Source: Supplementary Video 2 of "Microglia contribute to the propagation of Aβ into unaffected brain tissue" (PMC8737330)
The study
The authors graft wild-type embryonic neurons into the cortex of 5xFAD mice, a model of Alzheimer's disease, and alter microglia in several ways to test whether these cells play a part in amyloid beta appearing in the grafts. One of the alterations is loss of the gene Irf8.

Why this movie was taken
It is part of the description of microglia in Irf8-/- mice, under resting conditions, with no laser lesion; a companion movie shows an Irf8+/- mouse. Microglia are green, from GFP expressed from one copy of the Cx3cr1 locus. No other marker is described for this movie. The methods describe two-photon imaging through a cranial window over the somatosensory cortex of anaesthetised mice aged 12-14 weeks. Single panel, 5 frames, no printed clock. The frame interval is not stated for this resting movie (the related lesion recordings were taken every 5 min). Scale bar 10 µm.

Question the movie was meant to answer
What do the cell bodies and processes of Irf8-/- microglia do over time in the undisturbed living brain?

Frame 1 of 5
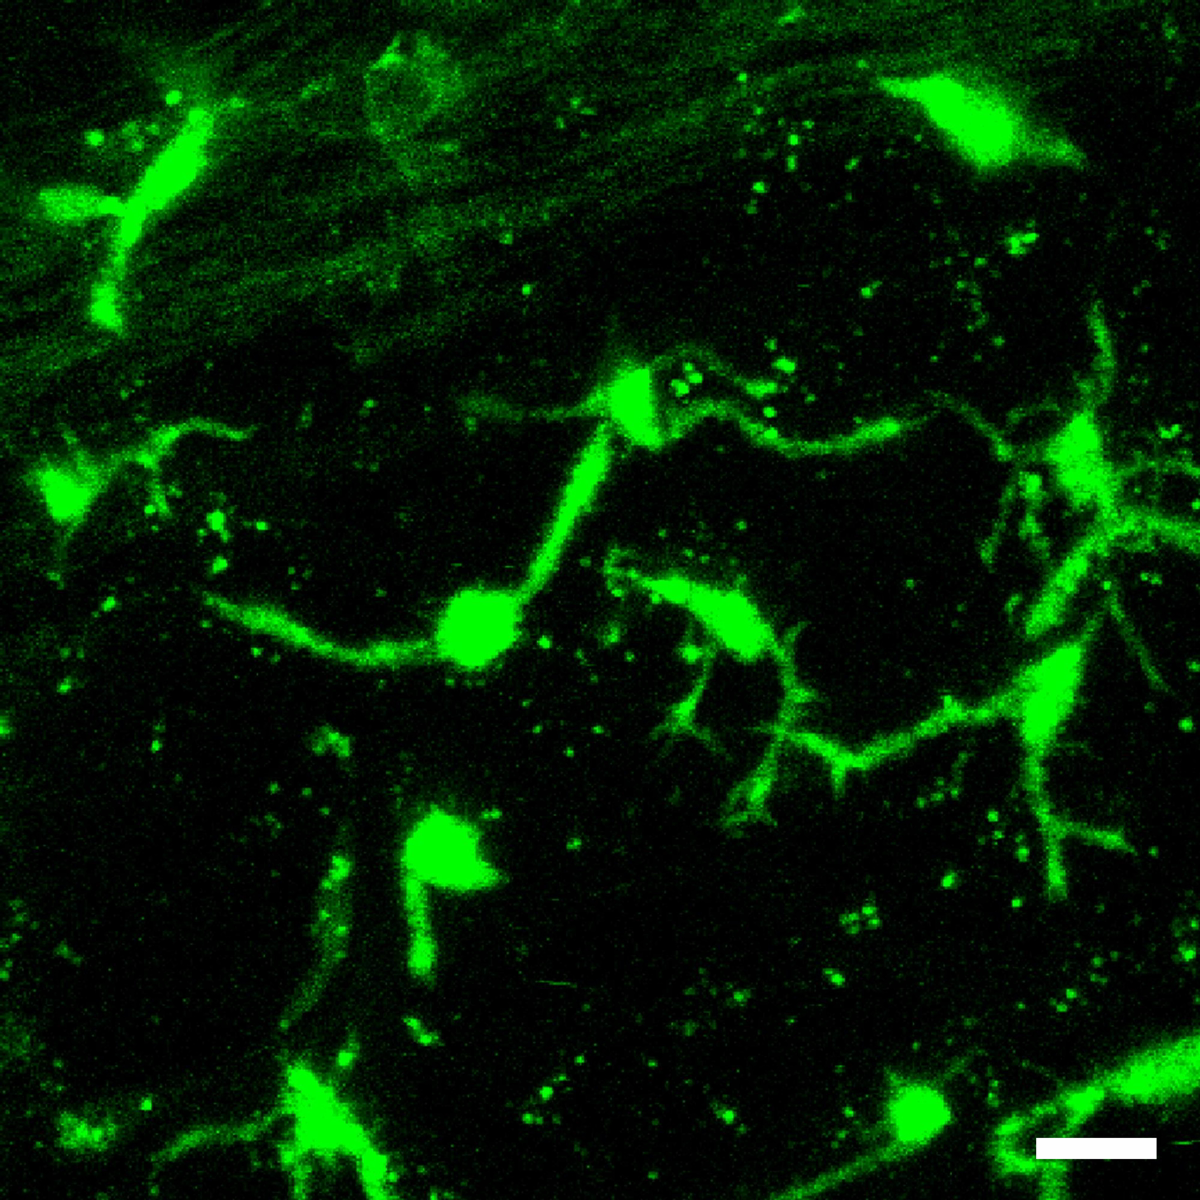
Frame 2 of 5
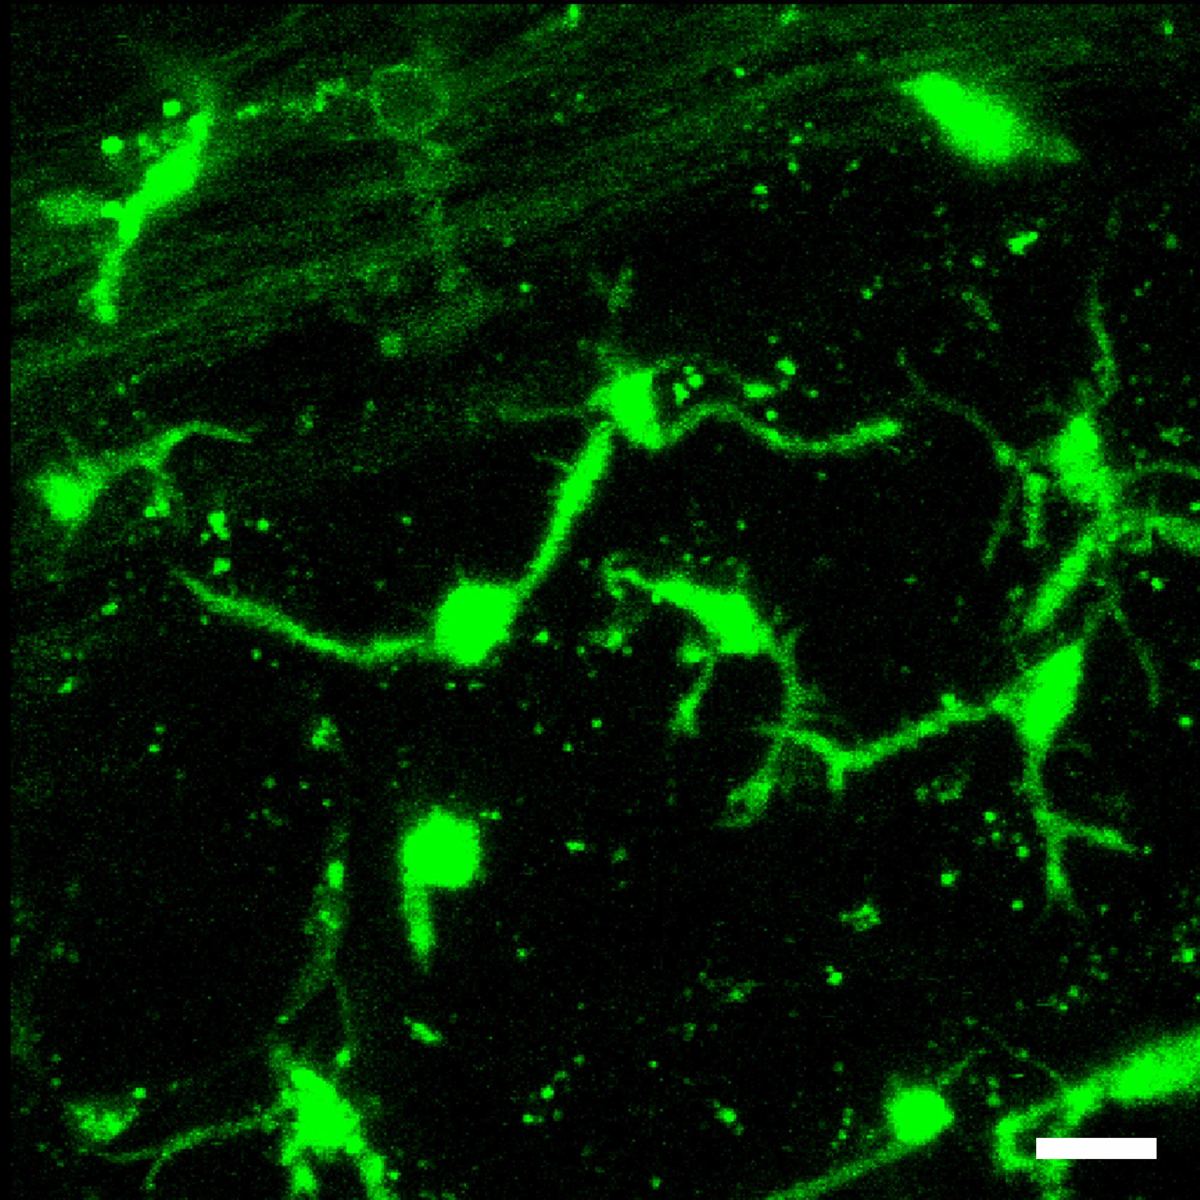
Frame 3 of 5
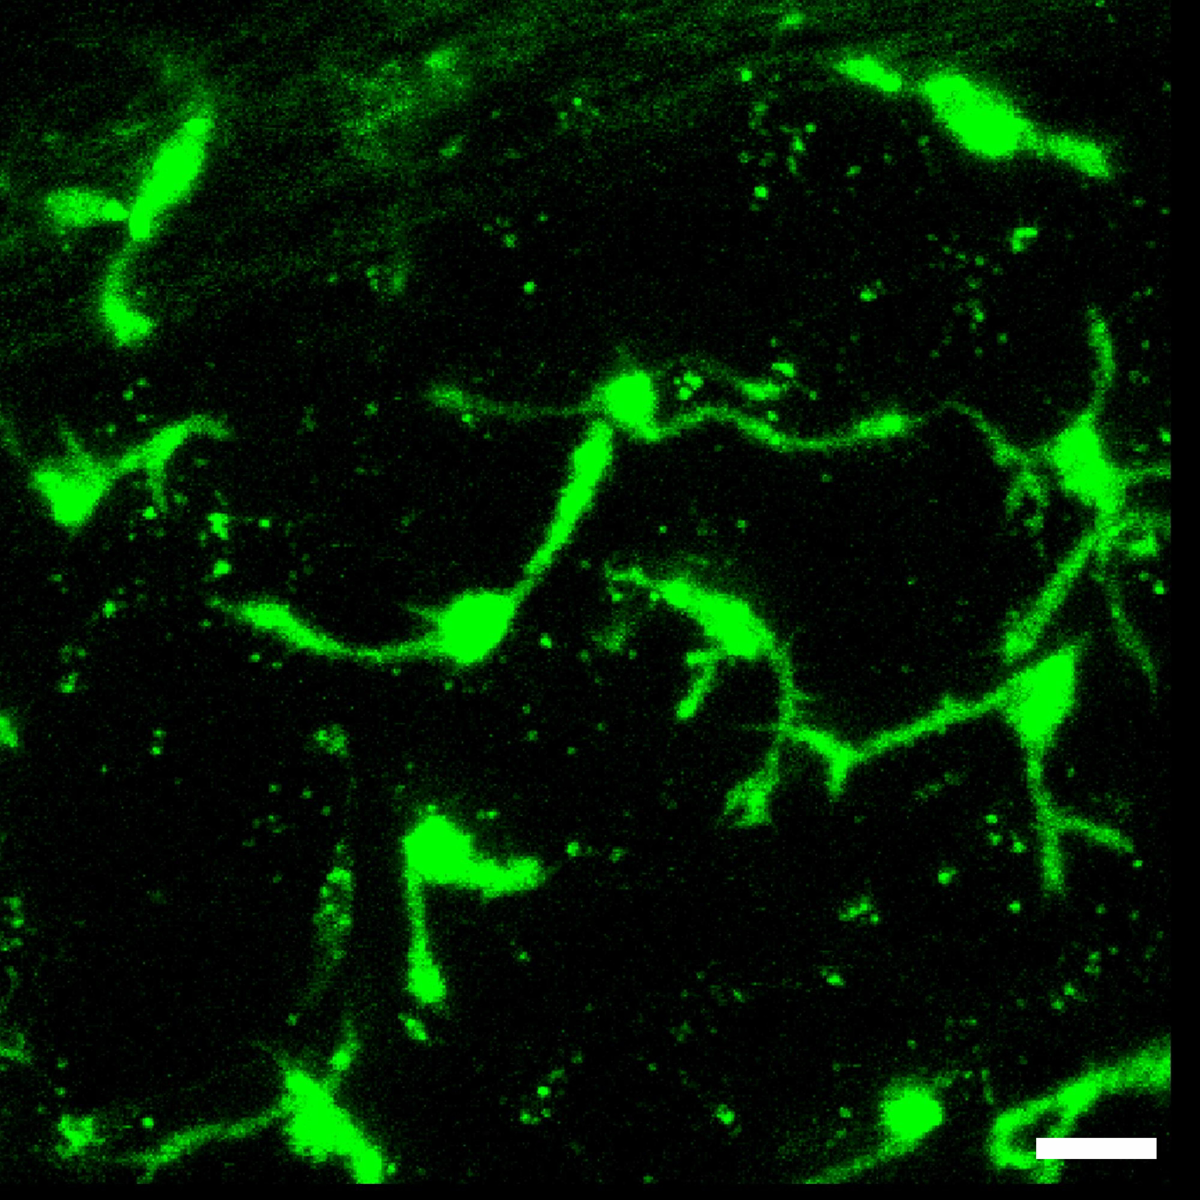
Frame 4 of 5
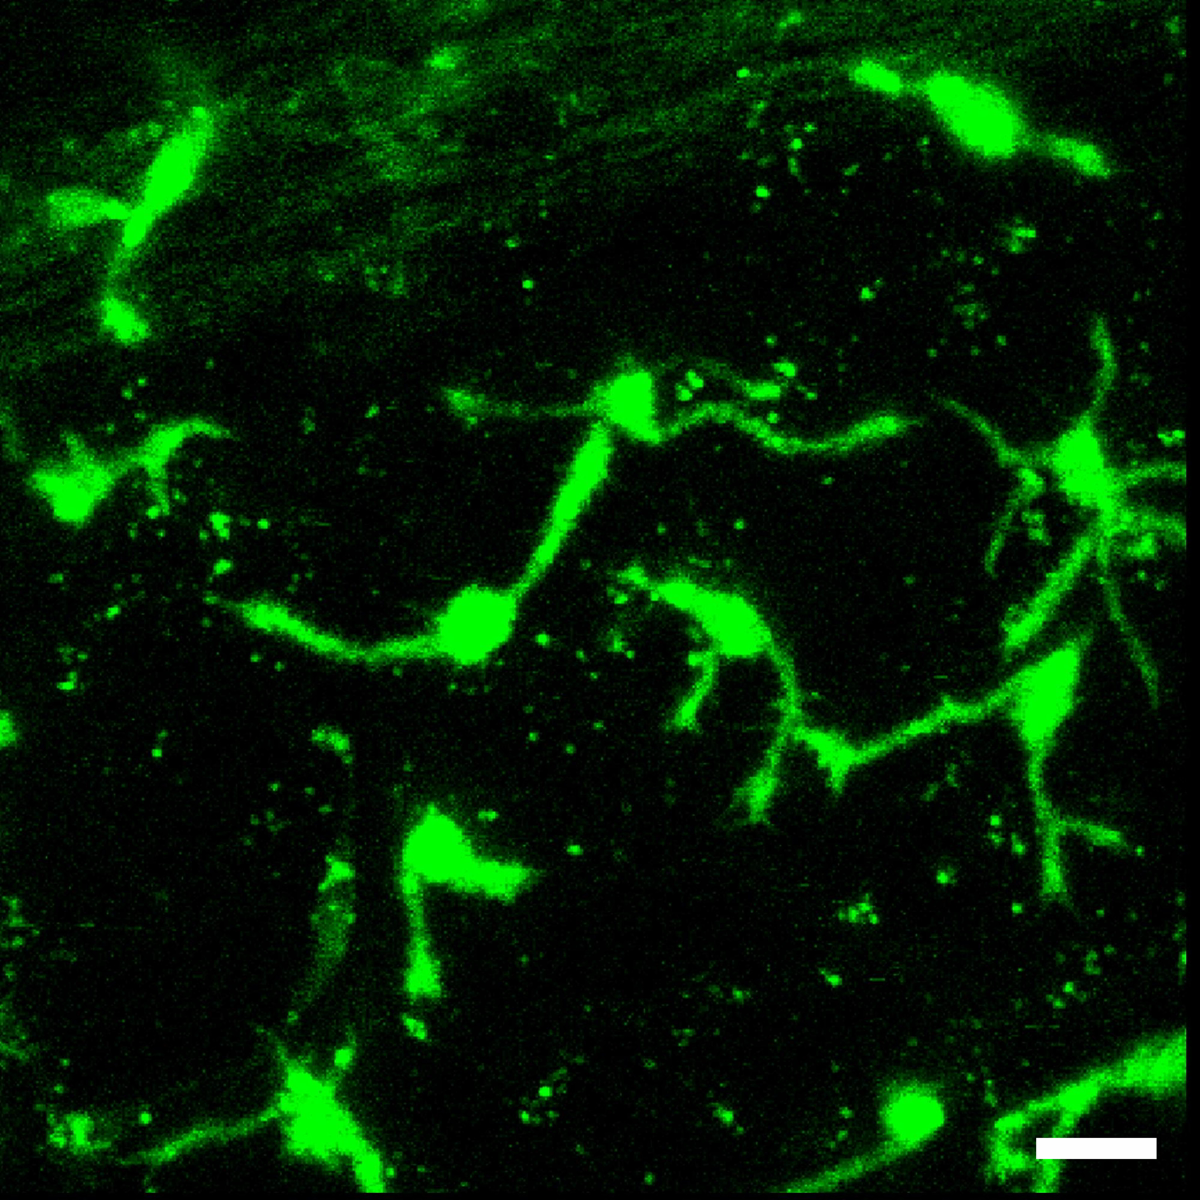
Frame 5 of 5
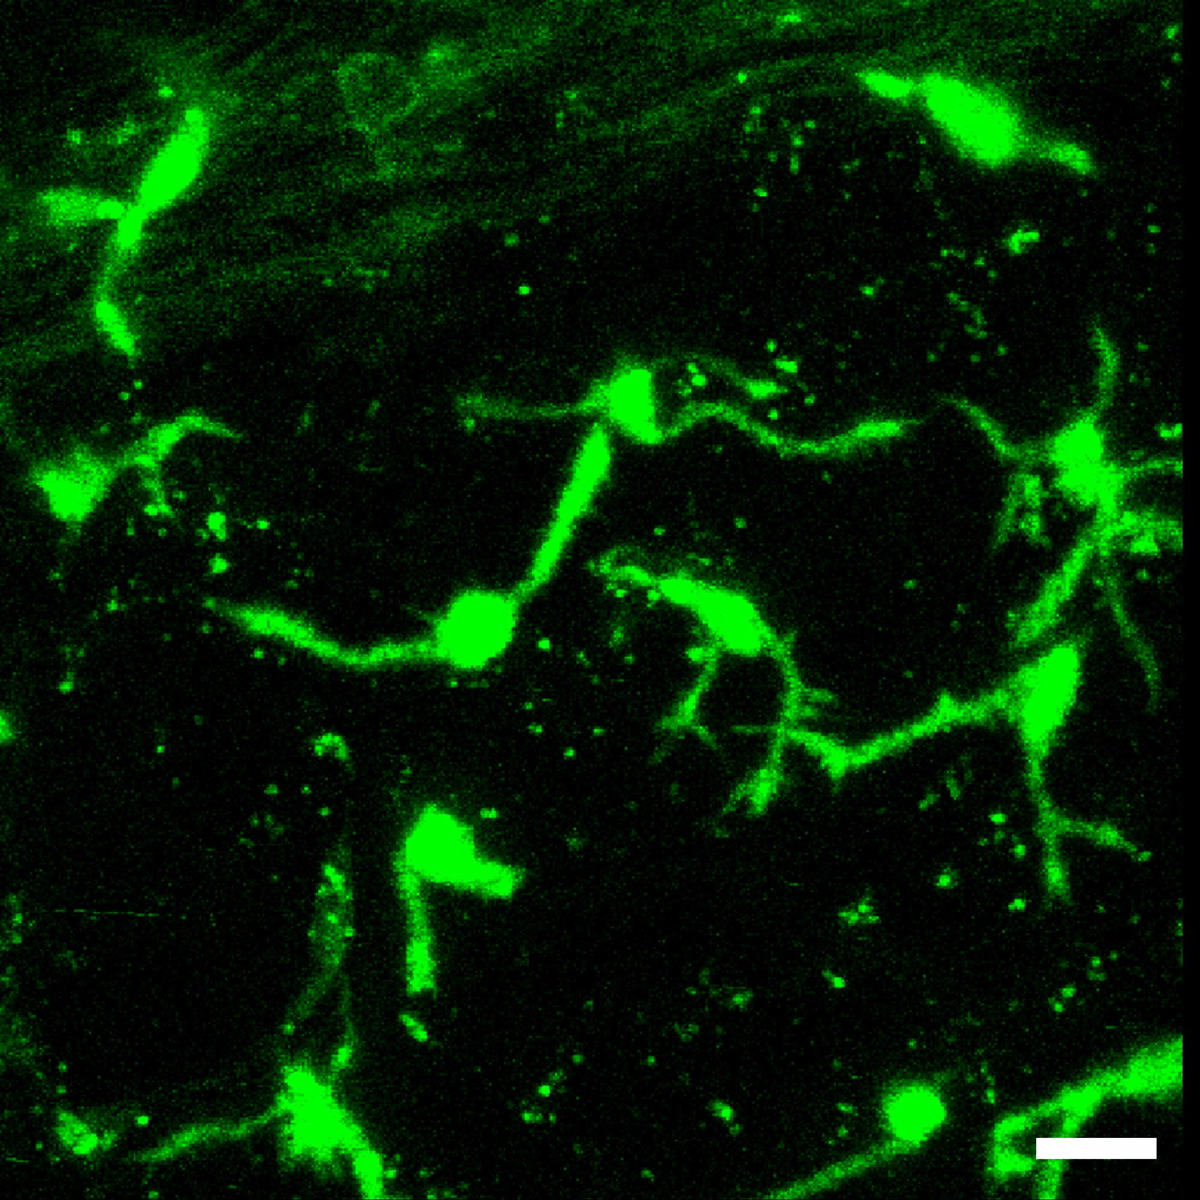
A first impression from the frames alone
Five mutant microglia form an almost closed chain of process-to-body and process-to-process links. Seen in frames: the two-armed cell joins the upper cell by a thick arm. The central cell's lower branch runs into the lower-right cell's body, which is joined by a thick process to the most branched cell. That cell's fine tips face the upper cell's long process. The major links persist in all five frames, and only the upper-to-branched link fades in and out. Established knowledge: resting microglia usually tile, and their tips touch briefly and withdraw. Inference: loss of IRF8 may weaken contact avoidance or leave daughter cells attached, giving a stable network instead of separate territories. Overlap in depth could produce the same picture. The notes covered only one pair; here the pattern repeats between several neighbours.

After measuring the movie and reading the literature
Two microglia pairs touch; no closed chain
In this movie two pairs of Irf8-mutant microglia stay visibly touching or overlapping in all five frames, but the proposed ring of five linked cells is broken by gaps, and the number of touches was not shown to differ from what random arm directions would give.

First, what cannot be tested: the movie has no depth series, no stated interval and no matched heterozygous measurement of contact lifetime. True contact, its duration relative to normal, and its cause are therefore open. What can be tested is whether five cells form a nearly closed, stable chain. They do not: 2 of 4 claimed links hold in 5 of 5 frames.

I compared the dimmest point on each link with that on eight paths inside single cells (level 49-174; ratio to the flanking signal 0.53-0.91). The two-armed cell's arm reaches the upper cell's body at level 120-163, ratio 0.52-0.82. The lower-right cell's arm meets the central cell's branch at 95-136, ratio 0.64-0.82. Both look like continuous signal. The second was misdescribed: it is arm against branch, and a spur continues beyond as if crossing.

The branched cell's blunt process lies beside the lower-right body with a dark slit between them. Its ratio is 0.53-0.57 in frames 1-2, at the edge of the controls and so unresolved, and 0.26-0.37 in frames 3-5, below all controls. Its level, 50-84, overlaps the dimmest control. The upper-to-branched tips read 14-32, below every control but above background; a faint thread is possible, most of all in frames 1 and 3. The central and two-armed cells have no better connection than through that gap, so the ring stays open.

Is the number of touches unusual? Turning each cell's shape at random about its body gave means of 1.2-4.1 against 2-5 observed; in 9 of 9 settings P was 0.12-0.82. Observed exceeded the mean in 7 of 9, and 11 cells give little power, so this fails to show an excess and does not prove there is none. In the other mutant movie 2 contacts among 25 cells compare with 3.1-4.4 expected; in the heterozygous lesion movie 5-11 compare with 5.2-10.2. Neither supports lost avoidance. One mutant pair there appears by eye to rearrange after the lesion, but its measured link did not weaken relative to its control, so bridges are not excluded.

The paper reports shorter branches and impaired motility (Fig. 2), and Fig. 3 and Extended Data Fig. 6 show no links. Sparse processes in this mutant are known (PMC3498170). Persistent contact is known for CD72 treatment in culture (PMC12157663). My reading, about 75%, is that slow arms lie against near neighbours; that is inference. The chain is not real. Two touching or overlapping pairs are, in this field only.

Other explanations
(a) Lasting homotypic contact from weakened repulsion: about 15%. For: two links in 5 of 5 frames. Against: contact number not above null. Lifetime against Irf8+/- is untested. (b) Unseparated daughters or cytoplasmic bridges: about 5%. For: link 1 runs from arm to body with no full gap. Against: only that no mitosis or division is seen. The Video 4 pair does not settle it: by eye a smooth Y-join is replaced by sprays from frame 2, but the measurement does not confirm separation. Pair level was 71, 35, 35, 45, 46, 59 in frames 1-6 while the within-cell lower arm was 116, 76, 76, 60, 55, 73; relative to that control the link did not weaken after frame 3, and it was lesion-driven. (c) Tunnelling nanotubes: about 1%; arms look much too thick (by eye, width not measured). (d) Overlap in depth plus saturated display making separate cells look fused: part of the main explanation, not separable from true touch here. (e) Some elongated cells near the fibrous surface being border macrophages: about 4%, no marker.

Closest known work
Nearest for the mutant: PMC3498170 (passages opened): IRF8-deficient cortex, wider, shorter microglia, areas without processes; fixed tissue, no contact lifetime. PMC3546867 (passages opened): thicker, sparser Irf8-/- processes; motility in vitro not different, which does not favour a simple motility defect. PMC8454118 (passages opened): Irf8 KO retinal microglia, fewer branches, altered distribution, adhesion genes changed; no live contacts. Nearest for the mechanism: PMC12157663 preprint (passages opened): recombinant CD72 makes normally brief microglial contacts persist, some for 100% of the recording; culture, not IRF8. PMC8527836 (passages opened): intercellular connections between untreated microglia, more with alpha-synuclein. Left as new: only the untested possibility of longer contact in Irf8-/- cortex in vivo. PMC10461927 and PMC11266354 seen as abstracts only.

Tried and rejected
Link levels in checks, and profiles and main-movie null in a check, used seeds about 62 px too low and are withdrawn; a check replaces them. Videos 3 and 4 in a check used automatic seeds and stand. My first report said controls were 80-174 and that link 3 lay below nearly all of them: wrong, since the branched cell's own thin process reads 49-102; a check was run to resolve this and leaves link 3 unresolved in frames 1-2. My earlier claim that the Video 4 pair argues against bridges is withdrawn. Video 4 tracking fails in frames 7-8, where controls collapse. The 'empty' patch in a check contained structure and is not used.

